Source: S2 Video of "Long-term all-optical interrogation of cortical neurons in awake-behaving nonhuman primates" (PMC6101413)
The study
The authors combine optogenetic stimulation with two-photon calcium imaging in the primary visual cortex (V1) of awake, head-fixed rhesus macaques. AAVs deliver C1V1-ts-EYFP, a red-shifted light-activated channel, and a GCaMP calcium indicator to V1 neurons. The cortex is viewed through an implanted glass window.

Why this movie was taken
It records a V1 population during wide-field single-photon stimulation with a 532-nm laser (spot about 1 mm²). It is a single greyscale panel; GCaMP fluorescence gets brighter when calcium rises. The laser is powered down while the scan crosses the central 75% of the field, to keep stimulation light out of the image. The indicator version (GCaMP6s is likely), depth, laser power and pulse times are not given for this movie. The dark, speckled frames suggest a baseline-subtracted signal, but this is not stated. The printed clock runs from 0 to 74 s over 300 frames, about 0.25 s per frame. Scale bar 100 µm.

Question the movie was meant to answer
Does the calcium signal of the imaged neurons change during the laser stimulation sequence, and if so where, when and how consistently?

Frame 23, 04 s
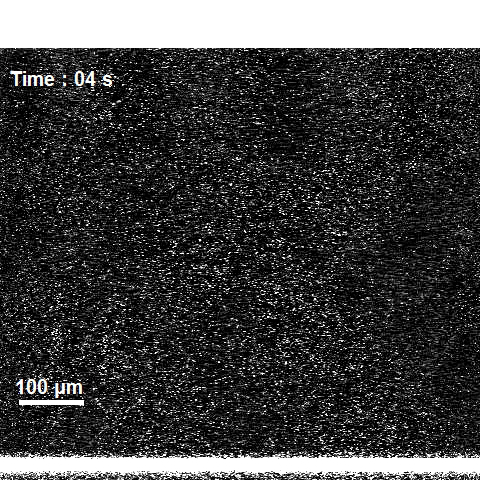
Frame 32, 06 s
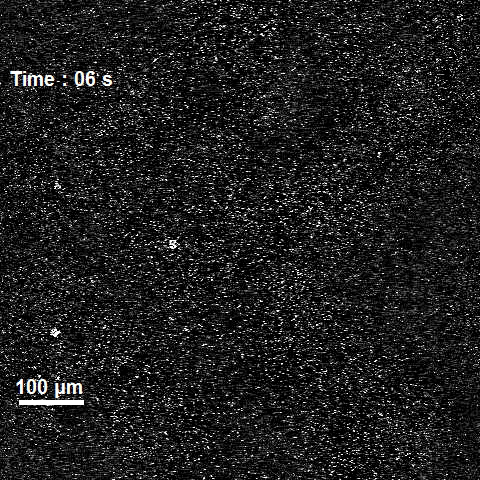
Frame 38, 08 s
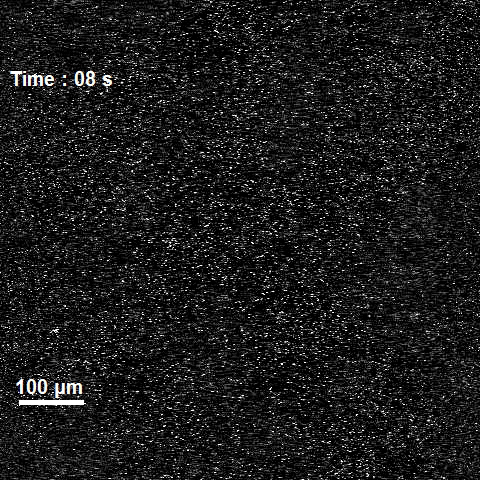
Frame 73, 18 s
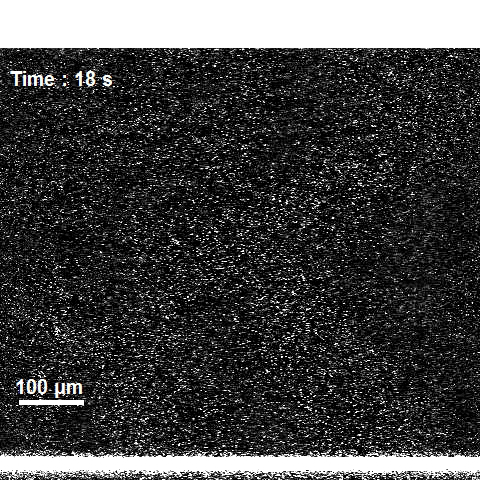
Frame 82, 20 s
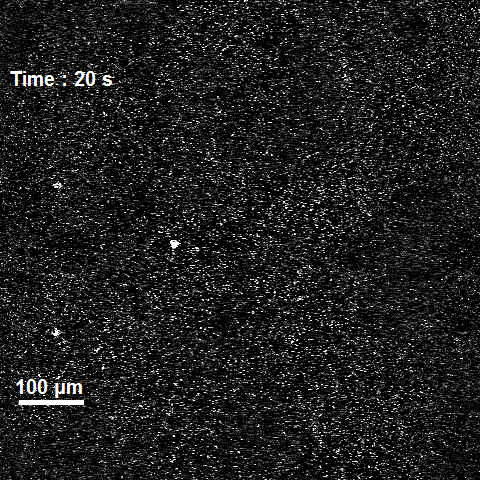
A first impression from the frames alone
A GCaMP-positive neuron fires without light, is never consistently recruited by it, and darkens after several pulses. Seen: compact transients occur with no laser bands before pulses 1, 3 and 4 and near 72 s. The third pulse arrives while its signal is still raised, and it then fades while cells around it brighten. The notes record it darker than surrounding tissue after some pulses. Established: C1V1 drive of excitatory cells can recruit inhibitory neurons. Inference: this may be a C1V1-negative cell under evoked inhibition. The simpler reading is that its own bursts were ending, and four bursts cannot separate the two. The first burst precedes any pulse, which argues against rebound as the only cause.

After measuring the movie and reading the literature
Neuron's dark spells come from background subtraction
One neuron in monkey visual cortex fires on its own and is not detectably switched on by the laser, and its darkening after a laser pulse is mostly explained by how the movie's background was subtracted.

First, what is missing: the raw fluorescence, an opsin map of this cell, and more pulses. The cause of the darkness is therefore inferred. This report concerns one cell, one movie and six pulses.

The neuron is real. It sits about 75 µm from the most conspicuous driven cell and lights up four times, each time beginning with the laser off (4 of 4). Of the ten strongest spots in the field it alone lacks a positive pulse response. The first reader was right that it is spontaneously active and not recruited.

The darkening is also in the pixels. After the third pulse the cell becomes a crisp dark disc for almost four seconds, with 83% of its pixels at zero against 51% nearby. But pixel noise shows sharply bounded blocks of frames between pulses, mutually anticorrelated within a block and not between blocks. This is the mark left when each block's own average is subtracted from it.

Block 132-168 holds the cell's longest burst, so its average is inflated and its quiet frames are pushed below zero and clipped. Across seven blocks the cell's quiet level falls as burst load rises (rho -0.85). Three of four burst blocks are dim; the first, truncated block is not, which counts against a complete account. The same signature appears where inhibition is not the issue: 8 of 8 of the most strongly driven cells go darker than their surroundings late in the blocks, in proportion to their earlier afterglow (within-cell rho -0.64 over 40 cell-blocks).

Two predictions of inhibition do not hold up. The burst interrupted by pulse 3 decays no faster than unlit bursts, though this is one event. On the three pulses with burst-free baselines the mean change is +4.7, with one drop in three; only 3.7% of 272 dark control spots rise as little. An undriven cell body fits, and weak suppression is not excluded. A cruder comparison with 300 random places put the cell below all of them, but it mixes in affected baselines.

The paper supplies an ordinary reason for an undriven cell: C1V1 came from a CaMKIIα promoter, GCaMP from synapsin, and co-expression was inefficient. It does not report this cell or describe the subtraction, and its population plots show responsive cells. Genuine suppression by C1V1 drive in macaque V1 is published, with recovery over a few hundred milliseconds.

Verdict: spontaneous bursts and non-recruitment are shown in one cell; evoked inhibition is not supported; the post-pulse dark spell is chiefly a baseline effect (85%). Dark cells in this movie should not be read as inhibited without raw data. Opsin absence is untested.

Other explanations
1. Laser-evoked inhibition. For: pulse change lower than about 96% of 272 control spots; 1 of 3 burst-free pulses drops; such suppression is known in macaque V1 with C1V1. Against: 2 of 3 burst-free pulses rise, mean +4.7; no faster burst decay under light (1 burst); shift test not significant (rank 0.14 of 50); published suppression outlasts light by about 0.2-0.3 s, not 4 s. As main cause of the dark spell 7%; a weak contribution is not excluded.
2. Burst ending plus intrinsic after-depression. For: darkness also follows the unlit burst at 165-170 (raw 19). Against: both spells lie in or border the same block; burst 1 is not followed by darkness. Burst ending explains the fade itself. After-depression: 7%.
3. Undriven soma appearing as a hole in brightening neuropil. It fits the relative darkness during pulses, since control spots also lag their rings. It does not fit 132-145, when the ring is flat. Likely contributor during pulses.
4. Rebound after pulses. Against: burst 1 precedes any pulse; onsets lag the previous pulse onset by 45, 22 and 21 frames, and 3 of 6 pulses have no large burst before the next pulse. Under 5%.
5. Motion or focus shift. Against: the ring is steady (29 in the dark spell) and the neighbouring driven cell stays in place in the images. Not measured by frame registration. Under 3%.

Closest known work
Nearest: PMC6203252 (opened). Macaque V1, CaMKII-C1V1, electrodes: 137 of 249 units facilitated, 23 suppressed in light, suppressed units returning to baseline 200-300 ms after laser offset. Same area, opsin family and the proposed mechanism; differs in readout and time scale. What is left as new here: nothing biological; only the demonstration that this movie's dark cells follow its subtraction blocks.
PMC7815594 (opened by passages): negative deviations in calcium imaging. It warns that real inhibition is missed; here a negative is created by the baseline.
PMC10774145 (abstract passage only): ensemble photostimulation in mouse visual cortex suppresses cells beyond 30 µm; different species and method.
PMC6101413: the source paper.

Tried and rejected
Evoked change against 300 random ROIs put the cell below all of them (-17). This is evidence for suppression at face value; set aside because it includes burst-affected baselines and compares a soma with random neuropil. S1-dark control spots and burst-free pulses shrank it to the 3.7th percentile.
Pulse-train shift test: not significant.
ROI half-block correlation: inconclusive, -0.08 to 0.31 within against 0.27 ± 0.12 between blocks.
Latent block means recovered from clipped data were not zero at the cell (2 to 32); this came out against a simple mean-zero account, though single-frame inversion of clipped, saturated pixels is unreliable.
Search for other undriven cells with unlit bursts: 0 found, so the burst version could not be replicated; afterglow of driven cells was used instead. That afterglow rho may be partly helped by strong and weak cells differing in other ways, so the within-cell rho (-0.64) is the better test.
Duplicate frames: none. Literature: six searches.

